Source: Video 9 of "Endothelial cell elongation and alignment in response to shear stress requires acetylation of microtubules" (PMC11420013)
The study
The authors culture human aortic or umbilical vein endothelial cells, keep them static or expose them to laminar shear stress (20 dynes/cm2), and test with drugs and CRISPR knockouts what microtubule dynamics and microtubule acetylation do in the cells' response to flow.

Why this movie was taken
It belongs to a set of live recordings used to check microtubule behaviour under the treatments. Cells were transfected with EB3-GFP (green), a marker of growing microtubules that appears as moving comets. The file has no caption or treatment label. By file order it may be one panel of the acetylation set (DMSO control, tubacin to inhibit HDAC6, 5z-7-oxozeaenol to inhibit TAK1, or loss of HDAC6 or aTAT1; static or after 48 h of flow), possibly the static DMSO control, but this is unsure. Single panel, spinning disk confocal, denoised. The methods give one image every 2 s for 2 min; no clock is printed. Scale bar 20 µm.

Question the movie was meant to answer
Are there EB3-GFP comets in these cells, and how do they move and distribute over time?

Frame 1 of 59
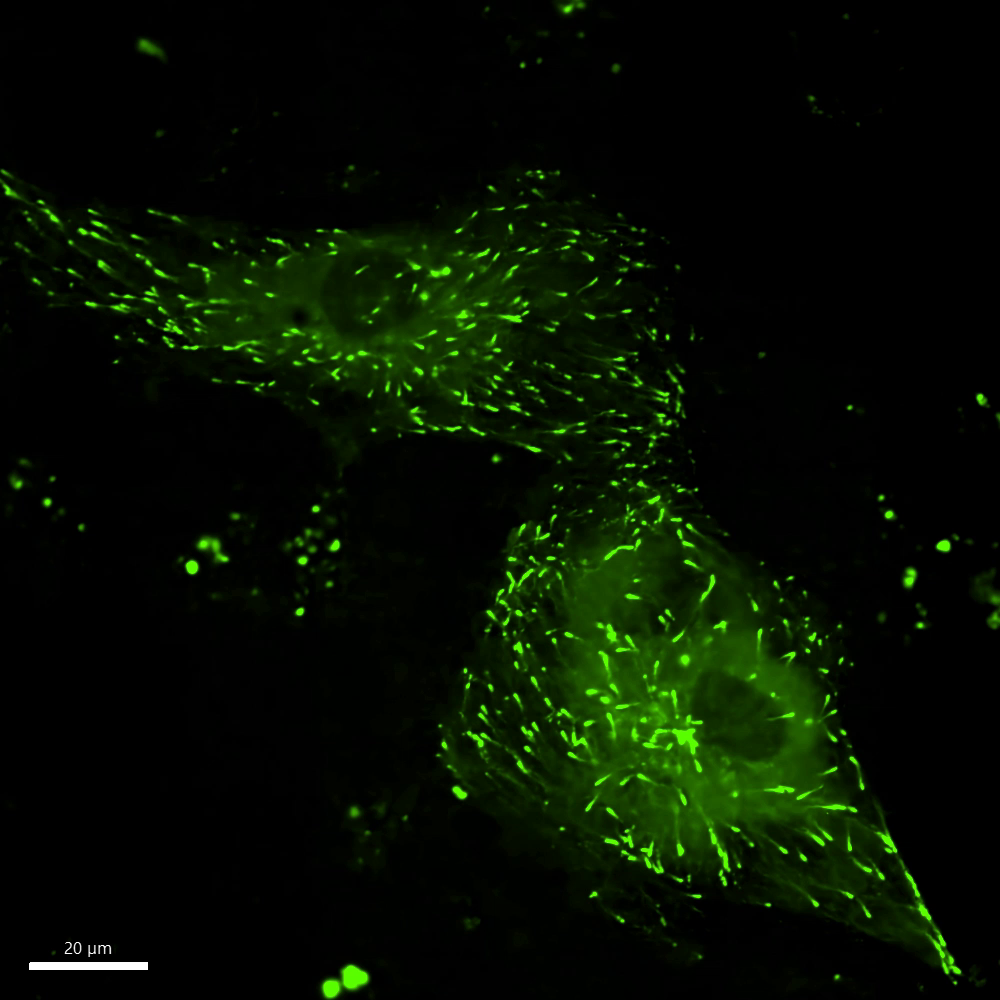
Two endothelial cells are assembling microtubules throughout their cytoplasm, each EB3-GFP comet marking a plus end that was growing when the image was taken. EB3 binds the freshly added, not yet fully hydrolysed tubulin at the tip and falls off within seconds as that lattice matures, so a comet has a bright head and a fading tail, and it vanishes when growth stops. Paused, shrinking or stable microtubules carry little EB3, so this reporter shows growth, not the whole array.

In the lower cell, comets surround a bright cluster beside the dark, EB3-poor nucleus, probably the centrosome, where microtubules are nucleated. Many heads point outward with tails trailing toward the centre, which implies growth toward the edge, and comets line up along the tapering tip. The upper, elongated cell has comets running mostly along its long axis and reaching the margin facing its neighbour. Diffuse signal is unbound EB3-GFP; round spots outside these cells are probably debris or vesicles in untransfected neighbours.

The study asks whether flow and tubulin acetylation, added by αTAT1 and removed by HDAC6, alter this growth. The treatment here is unknown, but abundant comets show that polymerization is active; speed and direction need later frames.

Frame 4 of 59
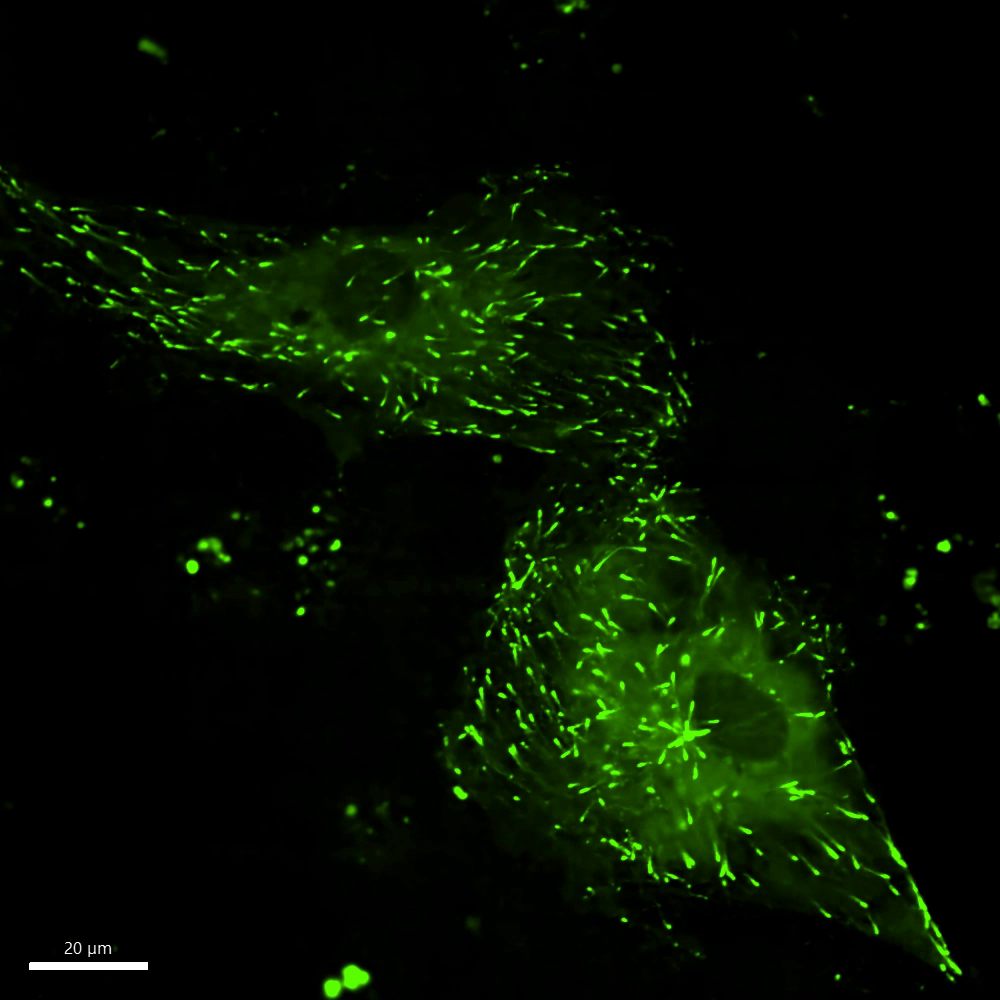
The lower cell is launching new growth from its centre. The compact cluster beside the nucleus opens into a star of short EB3 comets with heads pointing outward, which strengthens its identification as the centrosome. These are probably newly nucleated microtubules, though rescue of shrinking ones close to the centre would look similar.

The direction inferred from comet shape now holds in motion: comets advance head-first toward the margin and tapering tip. One beside the nucleus moves outward on a microtubule that appears to pass over or under it. Most comets in the cell's interior cover about 2–3 µm, or 0.3–0.5 µm/s if images are 2 s apart, brisk beside the average of about 0.2 µm/s reported for EB3 comets in U2OS cells (PMC3404095). At the free margin beyond the centrosome, comets crowd and cross, so tips do not all follow straight radial paths there.

The upper cell keeps extending plus ends along its long axis. Neither outline visibly changes, so microtubules turn over much faster than the cells reshape.

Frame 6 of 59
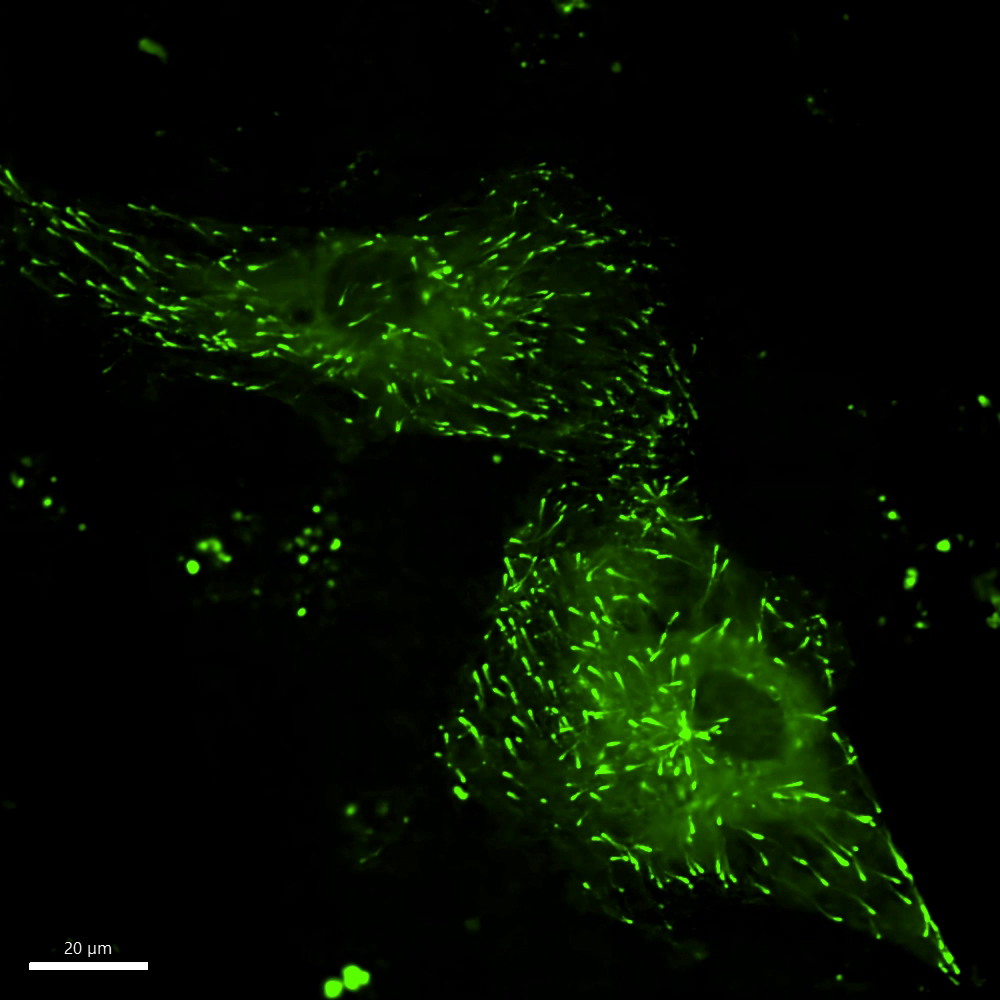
The lower cell's centrosome keeps seeding growth without a pause. Its star stays beside the nucleus while individual arms change: comets on the side away from the nucleus separate from the focus, and another now runs outward along the nuclear edge. Renewal of the star with a fixed centre favours repeated nucleation there.

Below the nucleus, a tight cluster of comets has spread into distinct plus ends heading toward the side margin. Several microtubules probably shared a path, perhaps a bundle, then diverged. Comets toward the tapering tip typically advance about 2 µm, or 0.5 µm/s at 2 s per image, the same pace as in the rest of the interior.

A star-like focus at the contact with the upper cell also persists, whereas a knot farther along the free margin disperses, so that one was probably tips crossing. The persistent focus could be non-centrosomal nucleation or converging plus ends; these frames cannot decide. The upper cell continues growing tips toward both ends.

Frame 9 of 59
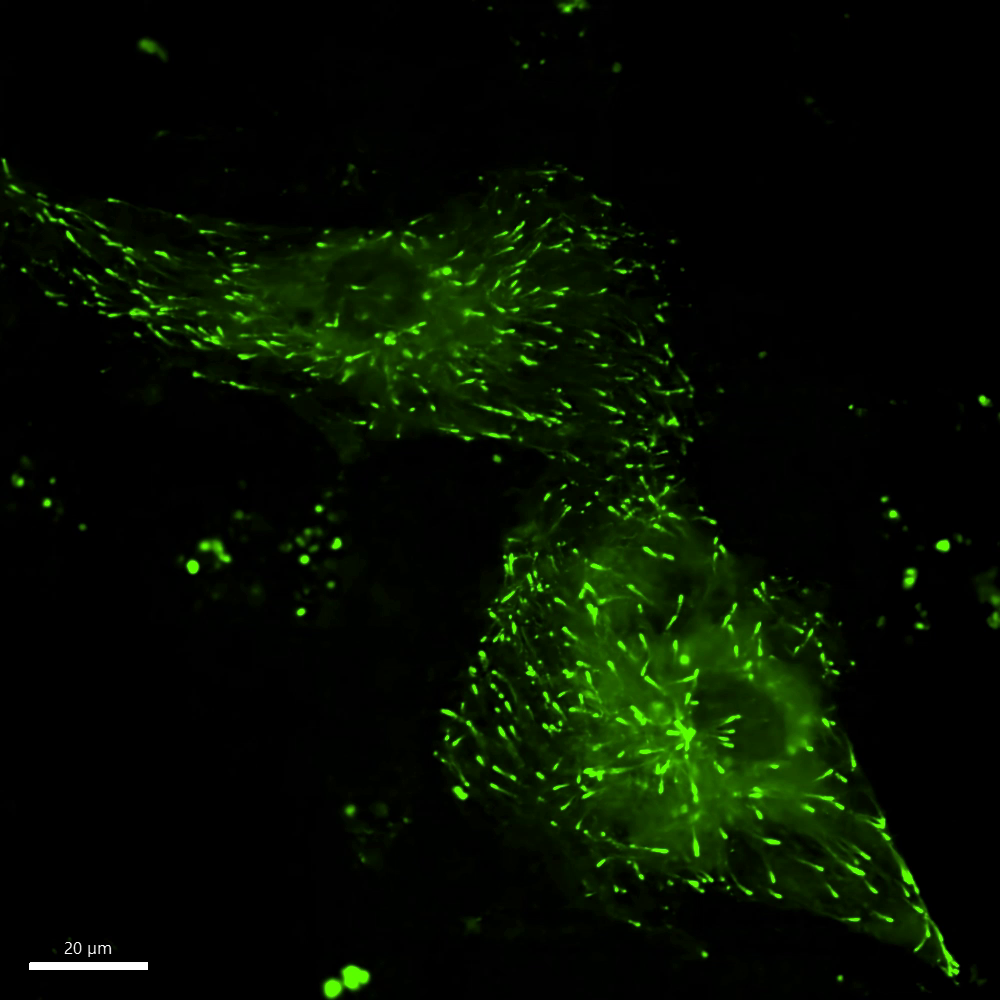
The lower cell's centrosome is sending a cohort of microtubules across the nucleus. The comets that crowded the nuclear side of the focus now form a fan over the EB3-poor nucleus, with heads about 2–3 µm farther out and a gap behind them, while the focus stays bright. Several tips leaving close together and then separating from a fixed origin fits clustered nucleation and outgrowth, although rescue near the centre remains possible. They must pass above or below the nucleus, since microtubules do not enter an intact one.

On the opposite heading from the contact, successive comets line up between the centrosome and the nearby margin, so new tips are probably following existing microtubules. At that margin, many comets are now short, compact spots. EB3 comet length falls as growth slows, so these tips may be slowing at the cortex, though tilt could shorten them too.

The star at the cell contact has loosened, which weakens the case for a stable nucleation site there. The upper cell maintains dense, mainly lengthwise growth.

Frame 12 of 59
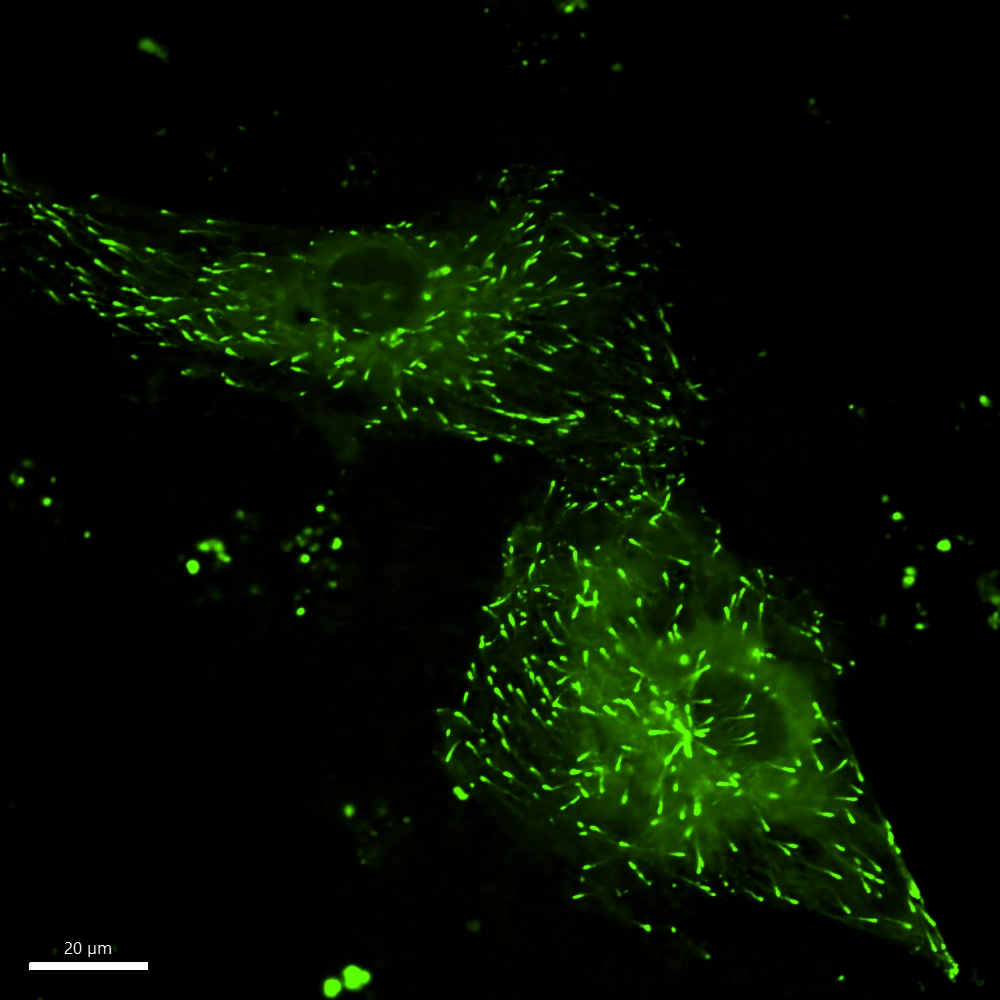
The lower cell's centrosome releases a second wave of microtubules behind the first. The cohort crossing the nucleus moves on another 3–4 µm, about 0.45–0.65 µm/s at 2 s per image, and its leading comets are still nearly side by side, so these plus ends grow at broadly similar rates. New comets now fill the gap between them and the focus. Successive waves leaving the same fixed point strengthen the case for repeated nucleation, most likely from γ-tubulin complexes, although γ-tubulin is not labelled here.

Toward the tapering tip, comets follow the straight cell edge, yet the tip itself does not advance and a compact signal remains at its end. Arriving microtubules therefore probably pause or switch to shrinkage there rather than pushing the membrane outward; EB3 cannot show which.

In the upper cell, a file of comets along the edge facing its neighbour shifts toward the contact, consistent with growth guided by a bundle. Growth elsewhere in that cell remains dense and mostly lengthwise.

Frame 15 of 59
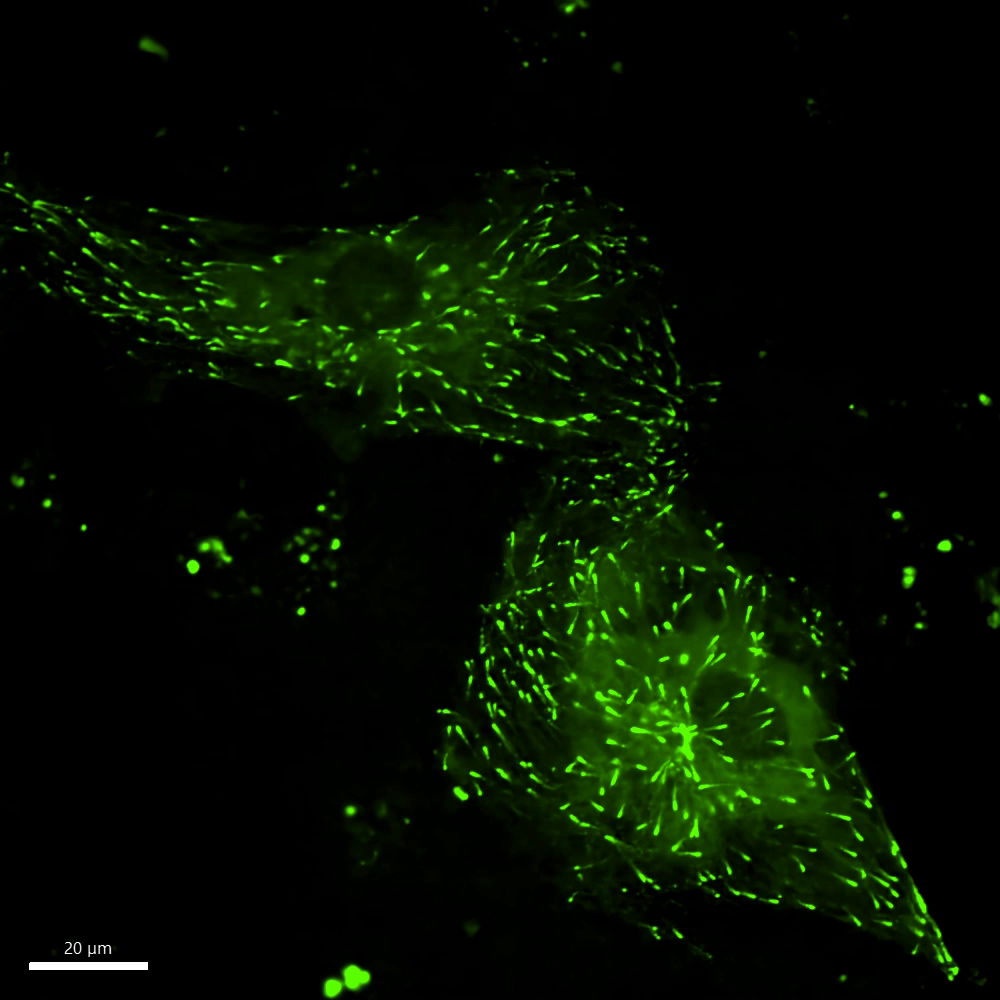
The lower cell's centrosome keeps its radial array supplied, and the microtubules crossing the nucleus have grown nearly to its far side. Their leading EB3 comets advance roughly 3.5–4.5 µm, or 0.6–0.75 µm/s at 2 s per image, faster than the roughly 0.5 µm/s of most tips in this cell's interior, so neighbouring microtubules do not all grow at one rate. Shorter comets still follow them from the fixed focus, and another fan spreads from it toward the free margin, so growth starts in several directions at once.

The three-armed knot between the centrosome and the cell contact separates into individual comets, so it was probably crossing plus ends rather than a nucleation site. By contrast, a round spot near the nucleus does not move and has no tail, so it is probably an aggregate or vesicle.

The upper cell maintains its lengthwise growth, and compact comets stay crowded at the contact, where tips from the two cells cannot be told apart.

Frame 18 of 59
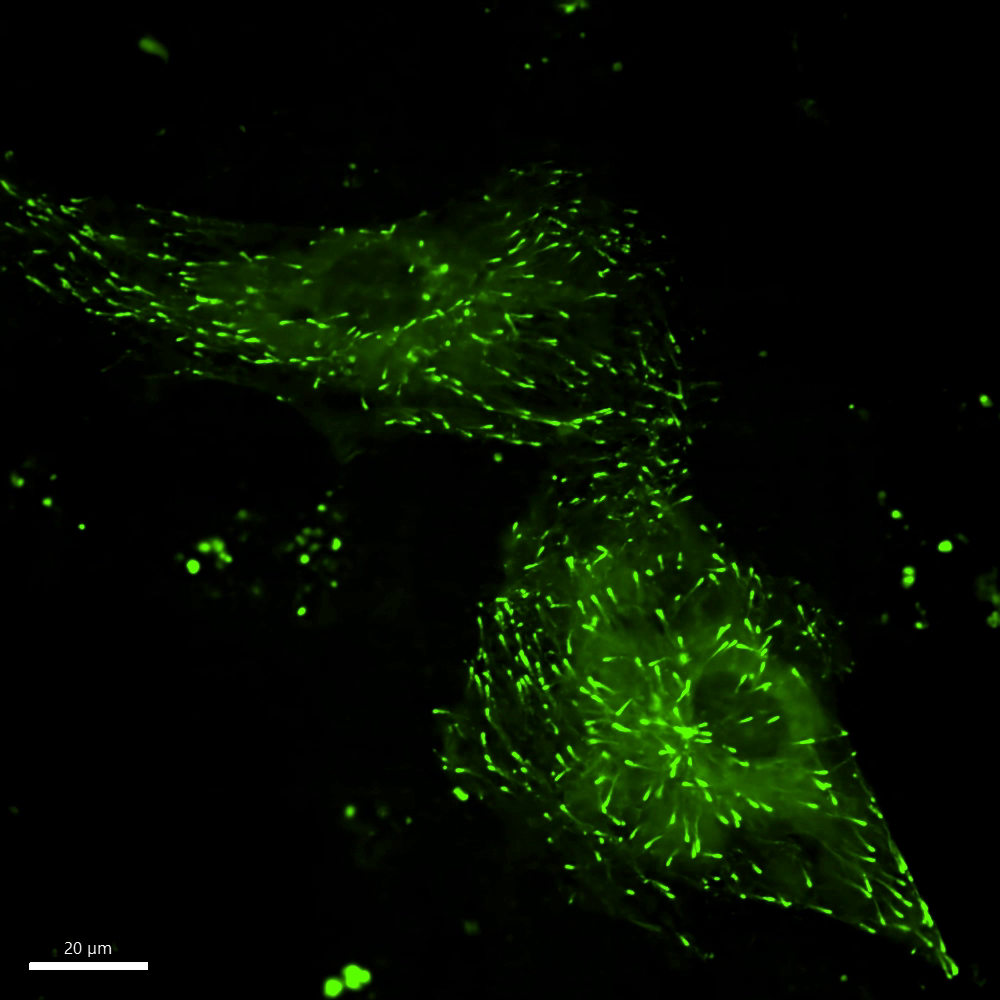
The lower cell's centrosome keeps its array supplied in several directions at once. The cohort that was crossing the nucleus has thinned to a few separated comets: some plus ends have grown past its far side, and others may have stopped growing and lost EB3. New short arms already point onto the nucleus from the focus behind them, while a fan of comets moves outward toward the free margin. Seeding toward the nucleus therefore continues, and the thinning reflects the earlier comets moving on.

The leader of the cohort clears the nucleus and gains about 4–5 µm, but its steps shorten as it nears the side margin, and several other comets there gain only 1–2 µm. This supports slowing at the cortex.

In the upper cell, comets set out from near a point beneath the nucleus, and a curved string of them runs past the nucleus while a file leads toward the contact, suggesting guidance by existing microtubules. That point could be its centrosome or Golgi membranes, which take over nucleation in umbilical vein endothelial cells without centrosomes (PMC5898915).

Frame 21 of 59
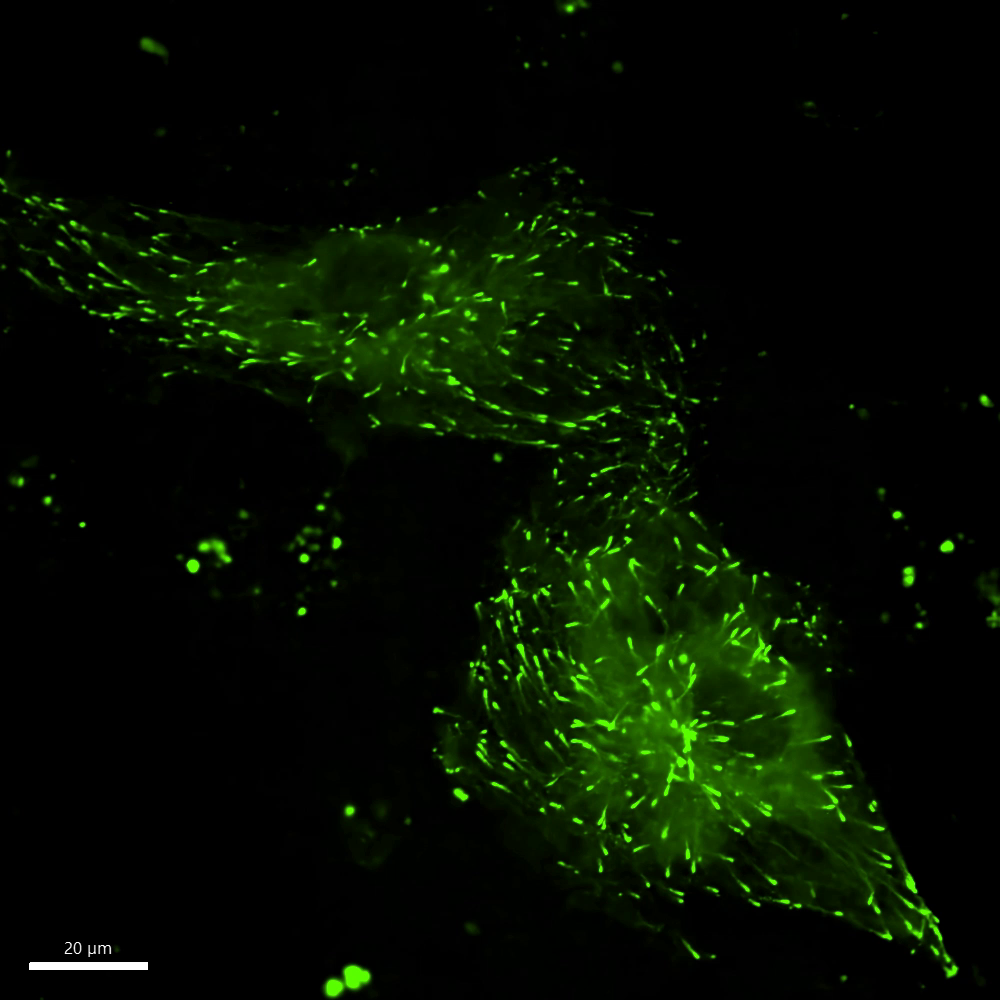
The lower cell's centrosome keeps nucleating microtubules while the balance of its output shifts. Short new comets follow earlier ones onto the nuclear region, so supply there is uninterrupted. On the side facing the margin opposite the contact, the compact arms open into separate comets in close succession. The focus itself stays put, which fits variable nucleation or early growth at a stable organizing centre, although chance clustering of few events would look similar.

Beyond the nucleus, a trackable comet advances about 3 µm (0.5 µm/s at 2 s per image), so some tips keep interior speed there. At the tapering tip, comets keep arriving without advancing the membrane, again suggesting that growth ends or pauses there.

In the upper cell, the curved string beside the nucleus breaks up, so that alignment was short-lived. The file along the edge toward the contact persists as its comets change, strengthening the case for a guiding bundle there.

